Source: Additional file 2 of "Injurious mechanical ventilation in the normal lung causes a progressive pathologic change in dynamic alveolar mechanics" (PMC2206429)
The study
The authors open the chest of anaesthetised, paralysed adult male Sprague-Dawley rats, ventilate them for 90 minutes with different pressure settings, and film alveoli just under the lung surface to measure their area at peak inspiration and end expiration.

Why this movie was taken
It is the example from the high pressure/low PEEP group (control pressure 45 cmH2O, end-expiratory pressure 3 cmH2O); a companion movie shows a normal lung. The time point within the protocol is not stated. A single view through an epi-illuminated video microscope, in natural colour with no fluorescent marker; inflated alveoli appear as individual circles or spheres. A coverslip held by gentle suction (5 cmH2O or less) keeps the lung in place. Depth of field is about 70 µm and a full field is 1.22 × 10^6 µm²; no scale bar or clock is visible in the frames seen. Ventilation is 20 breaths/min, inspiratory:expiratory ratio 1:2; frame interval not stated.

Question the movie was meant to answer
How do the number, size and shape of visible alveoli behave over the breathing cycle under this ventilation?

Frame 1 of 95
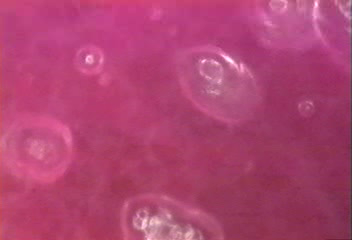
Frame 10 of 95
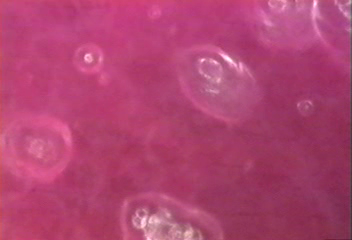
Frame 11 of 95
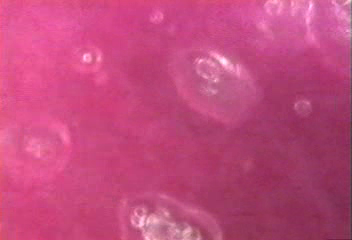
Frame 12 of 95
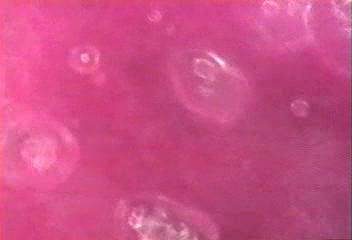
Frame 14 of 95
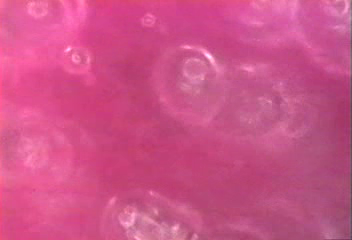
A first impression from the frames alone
A small gas pocket seems to narrow while its neighbours inflate, then recovers. Seen: in the close-ups the ring is widest before the breath, looks about a fifth narrower by frames 18-19, and is back to at least its first width by frames 64-95. These are rough contact-sheet estimates. Notes 3-7 said only that it barely changes or does not grow. Established knowledge: raising a sealed bubble by about 45 cmH2O over atmospheric pressure should reduce its diameter by only one or two percent. Inference: if the narrowing is real, simple gas compression is too small. The two expanding neighbours may squeeze it sideways so that it lengthens in depth, or some of its gas may move elsewhere. A focus change that shows a smaller cross-section is the main alternative.

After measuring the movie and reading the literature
One small lung bubble narrows during a breath
In one breath of an injured rat lung, one of the two small gas pockets that could be measured became about 11-15% narrower while airspaces near it popped open, and had its first width again once it could be seen clearly; the cause is untested.

The cause cannot be tested here: there is no depth, no pressure trace, no focal series at fixed pressure and only one breath. What follows is one pocket, out of two measured.

The field is mostly collapsed before the breath, with a few gas-filled units in red tissue. Inflation starts at about frame 11; units pop open and slide across the field. The ringed pocket at upper left keeps its mean diameter (25.9 px) through frame 14, then falls to 24.6, 23.9, 23.1, 23.0 and 22.1 px at frames 15-19. It is 26.1 px at frames 52-95. That is 11-15%, or about 8-10% at the least favourable, below the reader's estimate. Three colour channels agree, and a second method gives the same fall and return, though it rises partly at frame 20. Added blur does not reproduce the change, and refocusing at frames 41-51 leaves mean diameter steady. A second small pocket keeps its size within about 5% scatter and the opening lobe grows, so magnification is an unlikely cause. Recovery happens in blurred frames and was not watched.

Compression of sealed gas should remove about 1.4% of the diameter, so the reader is right that it is too small (my calculation, pressures). The narrowing begins as the central cluster's left lobe bulges towards the pocket, which fits local mechanical interaction. Several results speak against the proposed two-sided squeeze: the second pocket does not narrow, the upper-left unit is beside the first pocket at frames 13-14 without changing its mean diameter, and no stable axis appears at frames 15-19. A flattening at frames 11-14 could be an early squeeze or motion blur. The central highlight fades strongly as the ring narrows, so depth, tilt or surface shape changed too. I give local mechanics about 50% and an optical change of view about 40%.

The paper does not mention it. Its legend describes popping open and collapse, and none of its four figures shows a unit shrinking with inflation. Reviews already describe airspaces that shrink during inspiration in injured lungs, and mechanical coupling of flooded and aerated neighbours; the original reports were not opened. What is left as new is one example in an isolated pocket. The normal-lung movie offers no matching case. Repeated breaths with depth-resolved imaging of several isolated pockets would separate deformation, gas loss and optics.

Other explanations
1) Depth, tilt or view change: the ring is an optical feature of a wet sphere and could change without the pocket changing. For: highlight fades; other units lose focus at frames 12-14. Against: blur tests, stable diameter during refocusing at low pressure, ridge and outer edge both shrink, second pocket constant. None excludes tilt or a real focus change at high pressure. About 40%.
2) Gas leaves an open pocket (inverse ventilation or pendelluft). For: the loss is near isotropic; a sphere would lose about 30-39% of its volume. Against: no connecting airspace seen, no depth measured. Part of the 50% class; about 15% alone.
3) Compression of sealed gas alone: about tenfold too small. Below 3%.
4) Measurement error or magnification: three channels, two estimators and same-frame controls speak against it; control scatter is about 5%. About 5%.
5) A different pocket followed: frames 10-21 form one track, and the same companion lies at lower right before and after; frames 22-31 are not trackable. Unlikely.

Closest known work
Nearest opened: PMC7145899, review of lung intravital microscopy. It defines 'paradoxical' alveolar motion and reports inverse ventilation and pendelluft from Tabuchi et al. 2016 in three lung-injury models; it also cites Namati 2008 (smaller but more alveoli at end inspiration). Same: an airspace gets smaller while the lung inflates. Different, and all that is left as new: one isolated ringed pocket in collapsed tissue, narrowing as neighbours pop open.
PMC10070844 (opened): inverse ventilation, stunning, pendelluft, and mechanical interdependence of flooded and neighbouring alveoli; no trapped pocket in the passages read.
PMC7105828 (opened): stress concentration beside collapsed or flooded alveoli, general only.
PMC3966245, PMC6567926, PMC4797613, PMC2556747 (opened): no such case in the passages read.
Not opened: PMC2335337 (Namati 2008), not in the open collection, and Tabuchi 2016; both known only through the reviews.

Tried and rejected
Blur as the cause (Gaussian and disk tests): not supported, though true defocus at high pressure is untested. Global demagnification (second pocket, growing lobe): not supported. Stable squeeze axis at frames 15-19: not found; flattening at frames 11-14 is ambiguous. Normal-lung movie as a negative control: fits jump between rings, not used. Frames 20-21: faint, and the two estimators disagree at frame 20. Frames 22-40: not measurable.

